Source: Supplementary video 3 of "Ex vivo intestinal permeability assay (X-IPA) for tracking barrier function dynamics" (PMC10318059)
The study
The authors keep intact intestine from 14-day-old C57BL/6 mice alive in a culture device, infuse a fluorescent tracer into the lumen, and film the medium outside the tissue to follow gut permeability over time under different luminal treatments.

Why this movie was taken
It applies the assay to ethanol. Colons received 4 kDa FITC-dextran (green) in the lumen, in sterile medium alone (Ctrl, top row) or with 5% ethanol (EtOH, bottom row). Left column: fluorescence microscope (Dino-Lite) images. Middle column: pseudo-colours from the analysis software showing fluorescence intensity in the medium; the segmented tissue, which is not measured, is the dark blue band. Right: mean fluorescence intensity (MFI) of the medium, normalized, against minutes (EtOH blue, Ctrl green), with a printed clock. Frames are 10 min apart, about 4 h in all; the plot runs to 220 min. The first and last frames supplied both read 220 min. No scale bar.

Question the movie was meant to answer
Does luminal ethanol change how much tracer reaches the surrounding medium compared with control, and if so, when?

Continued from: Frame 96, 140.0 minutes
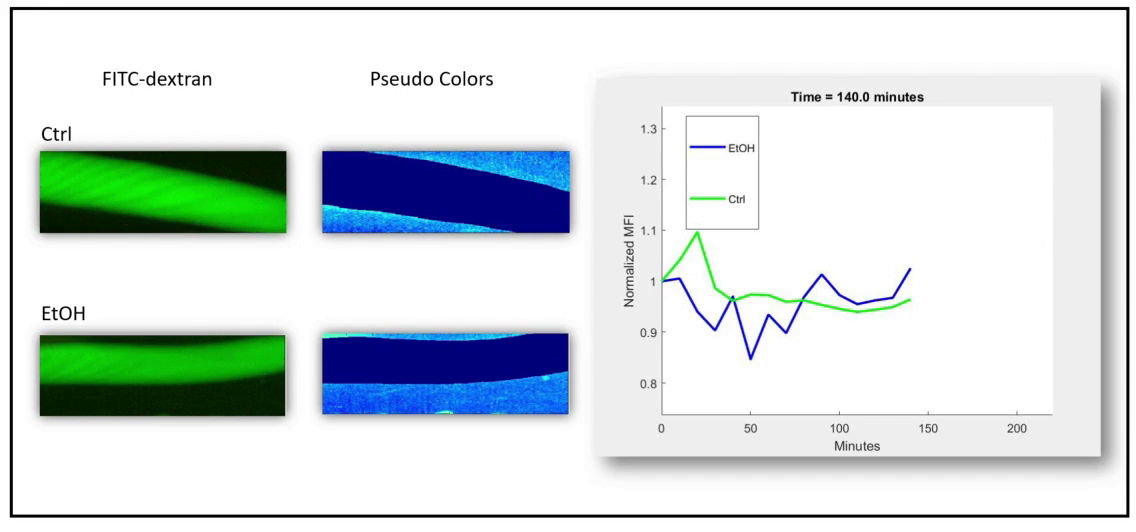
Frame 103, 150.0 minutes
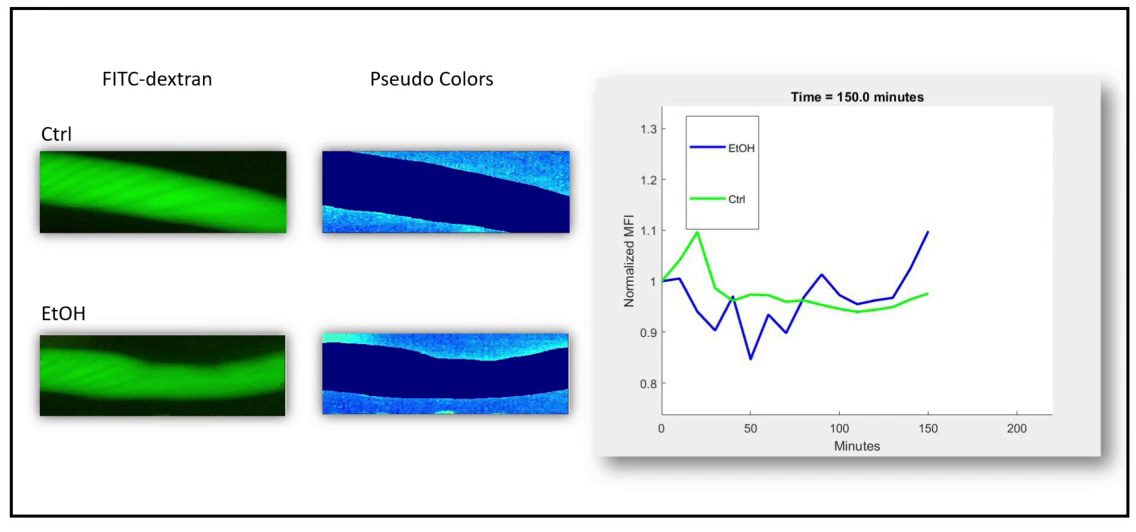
The ethanol colon moves and narrows again, so its steeper rise is not yet a clean leak measurement, but the case for tracer escape strengthens. Its medium climbs from about 1.025 to 1.10 of baseline while control gains only about 0.01, doubling the gap to roughly 0.12. The colon has bowed away from its brighter flank, exposing much more of it, so my test of a climb with the colon held still is not met. Yet when it was indented with this flank uncovered at 90 minutes, it read only about 1.01. The excess now fits FITC-dextran accumulating outside through loosened junctions or epithelial gaps, although the two postures are not identical.

The new indentation lies mainly on one wall. The segment is about a tenth narrower than ten minutes ago, while the neighbouring stretch is about a tenth wider, as if luminal fluid had been pushed along. Local muscle contraction or a bend could produce it; if contraction, the muscle still works after 150 minutes of ethanol. The control colon stays nearly still and its folds persist, so it shows no comparable leak.

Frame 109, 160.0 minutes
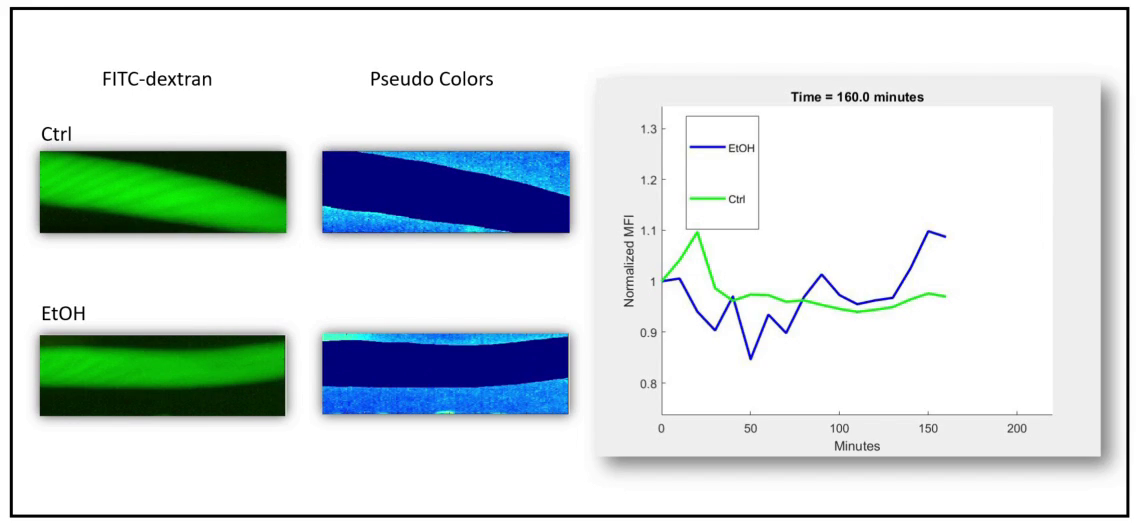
The ethanol colon now gives the best evidence so far that tracer has escaped. Its indentation disappears within ten minutes, leaving a smooth, evenly wide tube, so the narrowing was again reversible, through muscle relaxation or unbending. As it straightens, the colon covers much of the brighter flank it had exposed and uncovers more of the dimmer side. Sampling alone predicts a clear fall, yet the medium eases only from about 1.10 to 1.09 of baseline, against about 0.975 when the colon was similarly straight at 100 minutes.

The elevation therefore cannot come mainly from the bowed posture. FITC-dextran has probably accumulated outside, including on the dimmer side, through loosened junctions or small epithelial gaps, although the thin bright strip and lumen glow still contribute. The control colon barely moves and its medium slips to about 0.97, so the gap holds near 0.12. This plateau shows no further acceleration, though re-covering the flank could hide continuing leak.

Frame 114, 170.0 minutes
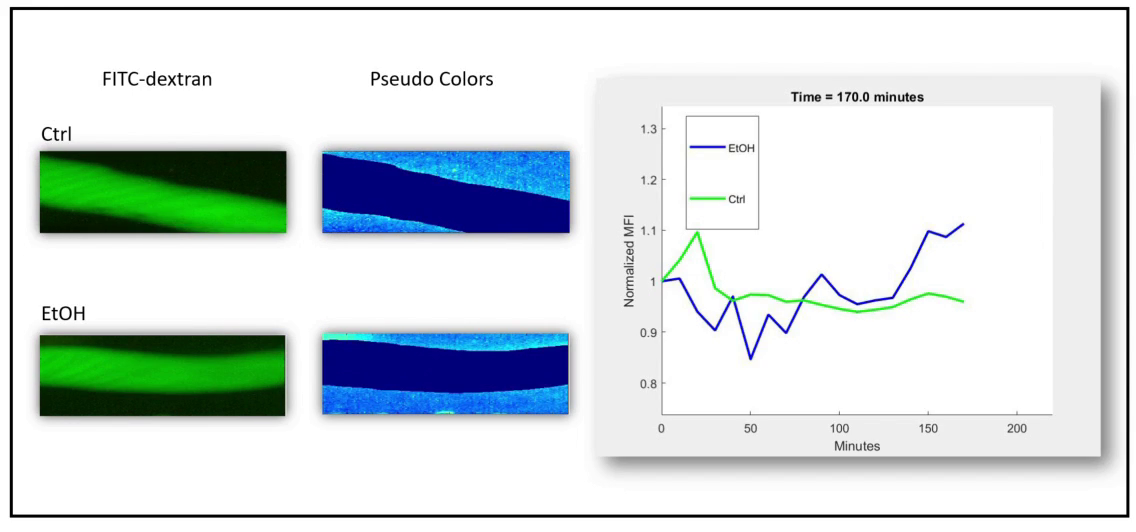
The ethanol colon stays above control and probably still holds its leaked tracer outside, but the new rise is not clean proof of faster escape. Its medium goes from about 1.09 to 1.11 of baseline while control slips to about 0.96, widening the gap to roughly 0.15. The colon also sags away from its brighter flank, uncovering more of it and covering some of the dimmer side, so sampling alone could supply this small gain. What supports leak is that the reading has now stayed high through bowed, straight and sagging postures. No plume appears along the wall, which favours diffuse escape over rupture.

The control colon turns wavy, with a shallow step on one wall and slight mid-length narrowing, probably a local smooth-muscle contraction, though bending could contribute. Its folds look sharper. Its medium does not rise despite this movement, so deformation alone does not force measurable tracer across its wall.

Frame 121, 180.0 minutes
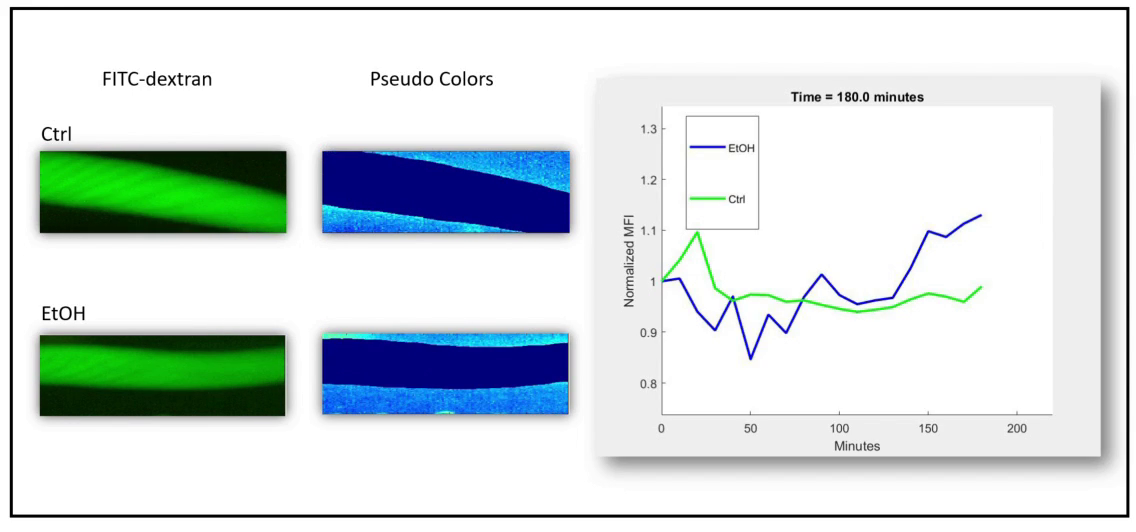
The ethanol colon probably keeps losing tracer, and this small step is cleaner evidence than the last. It rises slightly toward its brighter flank, covering part of it and exposing more of the dimmer side. Sampling alone predicts a fall, yet its medium climbs from about 1.11 to 1.13 of baseline. FITC-dextran accumulating outside, through loosened junctions or small epithelial gaps, fits better, and the absence of a visible plume still favours diffuse escape.

The control colon loses its step and mid-length narrowing, becoming smooth and wider, so the deformation reversed within ten minutes, as expected if a local contraction relaxed or a bend straightened. Its lumen also looks brighter, probably because more tracer fills the widened segment. Its medium rises from about 0.96 to 0.99, but added lumen glow and changed sampling could explain that, and it remains below baseline. The gap therefore narrows slightly, to about 0.14: ethanol's excess persists without accelerating.

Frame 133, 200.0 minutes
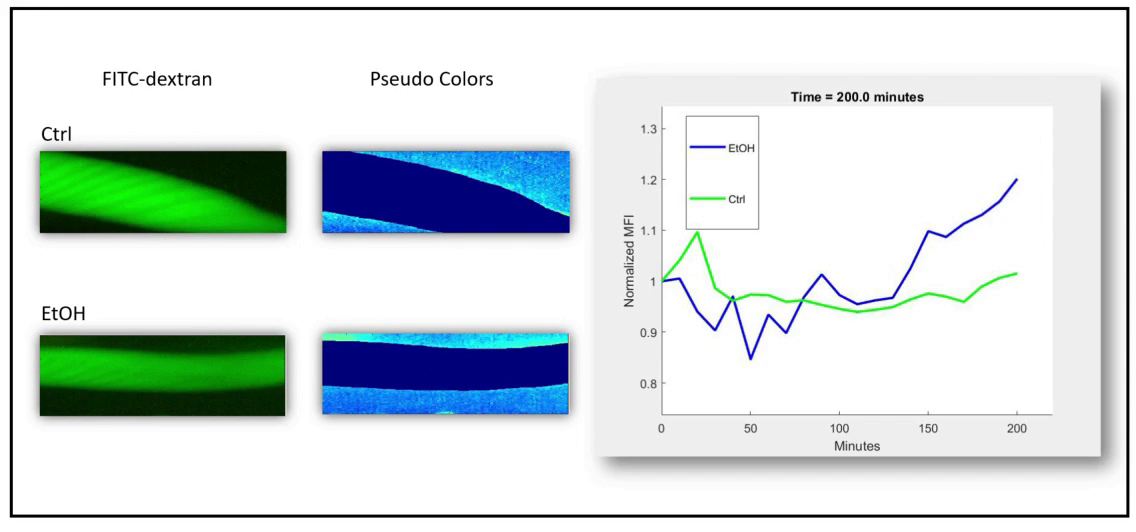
The ethanol colon's excess leak probably grows again, mainly in the second half of this interval. Its medium rises from about 1.13 to 1.155, then 1.20 of baseline, while control gains about 0.025 overall, so the gap widens from roughly 0.14 to 0.185. The colon sags slightly and uncovers more of its brighter flank, which must contribute. However, at the same distance from the wall that flank is itself about a tenth brighter, supporting accumulated FITC-dextran, whereas the dimmer side gains only 2 to 3%. Escape may therefore be uneven around the wall, or medium may clear faster on the dimmer side. No discrete plume appears, so junction loosening or scattered epithelial gaps remain likelier than rupture. The lumen dims slightly, but leak, dilution and bleaching cannot be separated.

The control colon barely moves until 190 minutes, then one end tapers and drops partly out of view, through local contraction or bending. Its medium has crept back above baseline, to about 1.015. Medium at a fixed place beside it brightens before the taper too, so sampling is not the whole cause and slow leak as the explant ages becomes plausible.

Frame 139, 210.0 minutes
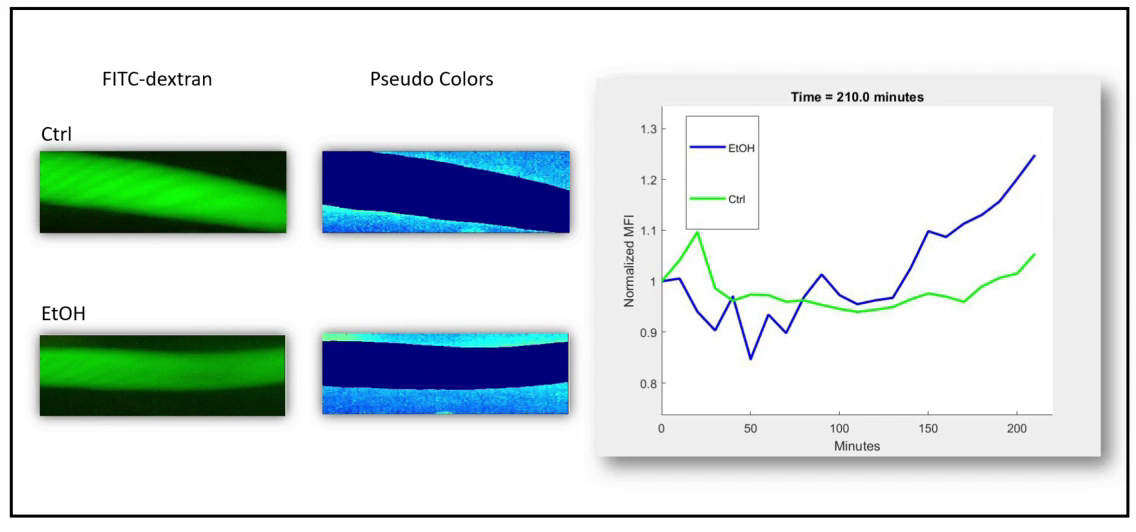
The ethanol colon now gives the cleanest sign of continuing leak. It barely moves, keeping nearly the same flanks exposed, yet its medium climbs from about 1.20 to 1.25 of baseline. This meets the test I set at 140 minutes: a rise with the colon held still. The dimmer side also looks slightly brighter along its length with no discrete plume, so FITC-dextran is probably escaping diffusely through loosened junctions or scattered epithelial gaps, then spreading in the medium.

The control colon's tapered end returns to a wide, smooth tube within ten minutes, so that change was reversible, through muscle relaxation or unbending. Its medium gains nearly as much, from about 1.015 to 1.05, but the movement uncovers a bright strip beside one wall, so sampling and lumen glow can account for it. Slow leak as the explant ages remains possible and could add to the ethanol rise too. The gap therefore widens only slightly, to about 0.195.

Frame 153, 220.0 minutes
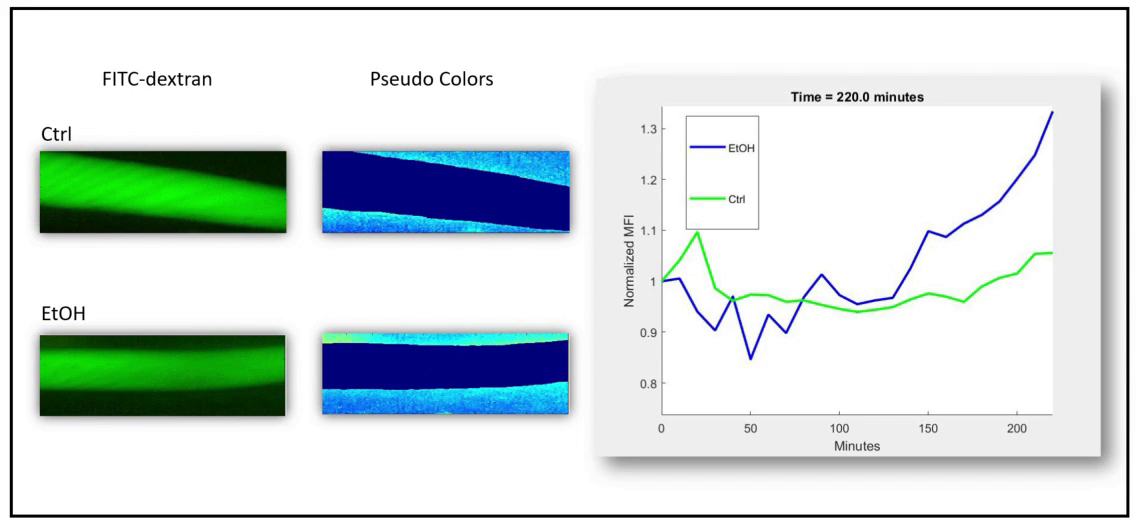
The ethanol colon probably leaks faster at the end: its medium rises from about 1.25 to 1.33 of baseline while control stays near 1.055. The step matches the rebound at 60 minutes, but that one came mostly from movement and this one does not. The gap widens from about 0.195 to 0.28. The colon straightens slightly, uncovering a little more of its brightest medium at one end but covering some at mid-length, so sampling may contribute but is unlikely to supply the whole gain. The dimmer side brightens by roughly a tenth at equal distance from the wall, at least as much as the brighter flank, and without a plume, again favouring diffuse FITC-dextran escape through loosened junctions or scattered epithelial gaps.

The control colon straightens too and its reading levels off. One flat interval does not exclude the slow ageing leak I considered at 210 minutes, since its medium stays above its mid-recording level.

Ethanol's effect on the reading is therefore delayed, with a widening gap after about 130 minutes, although the dimmer side began to brighten near 60. In Caco-2 cells ethanol lowers barrier resistance within 3 hours, while loss of occludin and JAM-A takes about 6 [PMC5727288], so junction rearrangement is a likelier cause here than loss of junction protein. Folds persist, so damage need not be gross, but one colon per condition leaves reproducibility untested.

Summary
Each living colon holds FITC-dextran behind mucus and one epithelial layer, whose tight junctions limit passage between cells. Tracer that passes must still diffuse through the lamina propria and muscle to reach the measured medium. For 50 minutes neither colon shows sustained leak. Control peaks near 1.10 of baseline at 20 minutes and falls back; ethanol drops to about 0.85 at 50. These swings mostly follow the colons' movements, which change the medium sampled. From about 60 minutes the ethanol colon's dimmer side brightens by some 15%, then holds level from 80 to 130, while control drifts down. Over the same period both lumens fall below saturation and oblique mucosal folds appear. The ethanol colon indents and recovers twice, around 90 and 150 minutes. Its medium then climbs from about 0.97 at 130 minutes to 1.10 at 150 and 1.33 at 220, while control ends near 1.055. Diffuse escape through loosened junctions or small epithelial gaps probably explains the rise; no plume suggests rupture.

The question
Partly answered. In this pair, the ethanol colon's medium gains more tracer signal than control's. The trace stays above control after about 80 minutes and the gap widens after about 130, but the same stretch of dimmer medium begins brightening near 60, so movement probably hid an earlier onset. Mixing from the brighter flank could account for part of that first gain. The strongest later evidence is the level held after the colon straightens at 160, the gain at 180 despite covering bright medium, and the rises at 210 and 220 on both flanks. By 220 the gap is about 0.28, although the ethanol lumen is dimmer than early on, so lumen glow alone is an unlikely cause. Control medium also creeps up after 170; control colons in the paper's EGTA movie, and one in its putrescine movie, rise late too, so some late leak is not ethanol's doing. One colon per condition cannot show reproducibility, and the tracer cannot separate junction opening from cell loss.

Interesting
First, the ethanol colon's indentations at 90 and 150 minutes vanish within ten minutes while neighbouring gut widens, and control deforms reversibly at 170. Muscle may remain contractile under ethanol; confidence is low to moderate, because bending could look alike. Folds return to their earlier places afterwards, which argues against rolling. Faster filming with luminal pressure recording, with and without a muscle relaxant, would test this.

Second, the leak seems to come in two phases, a small gain at 60 to 80 minutes and a larger one after 130. Injury may develop slowly, or tracer may cross the wall slowly; I am moderately sure of the timing, not its cause. Adding tracer after different ethanol exposures, then staining ZO-1 and cleaved caspase-3, would separate these.

Third, the luminal signal fades in both colons, but control levels off after about 120 minutes while ethanol keeps falling, and its folds emerge earlier. Dilution, a thinner luminal layer, bleaching or leak could explain the fading, and ethanol might alter fluid secretion or mucus. Confidence in an ethanol effect is low. Unsaturated imaging, sampled luminal fluid and mucus staining in replicate colons would test it.

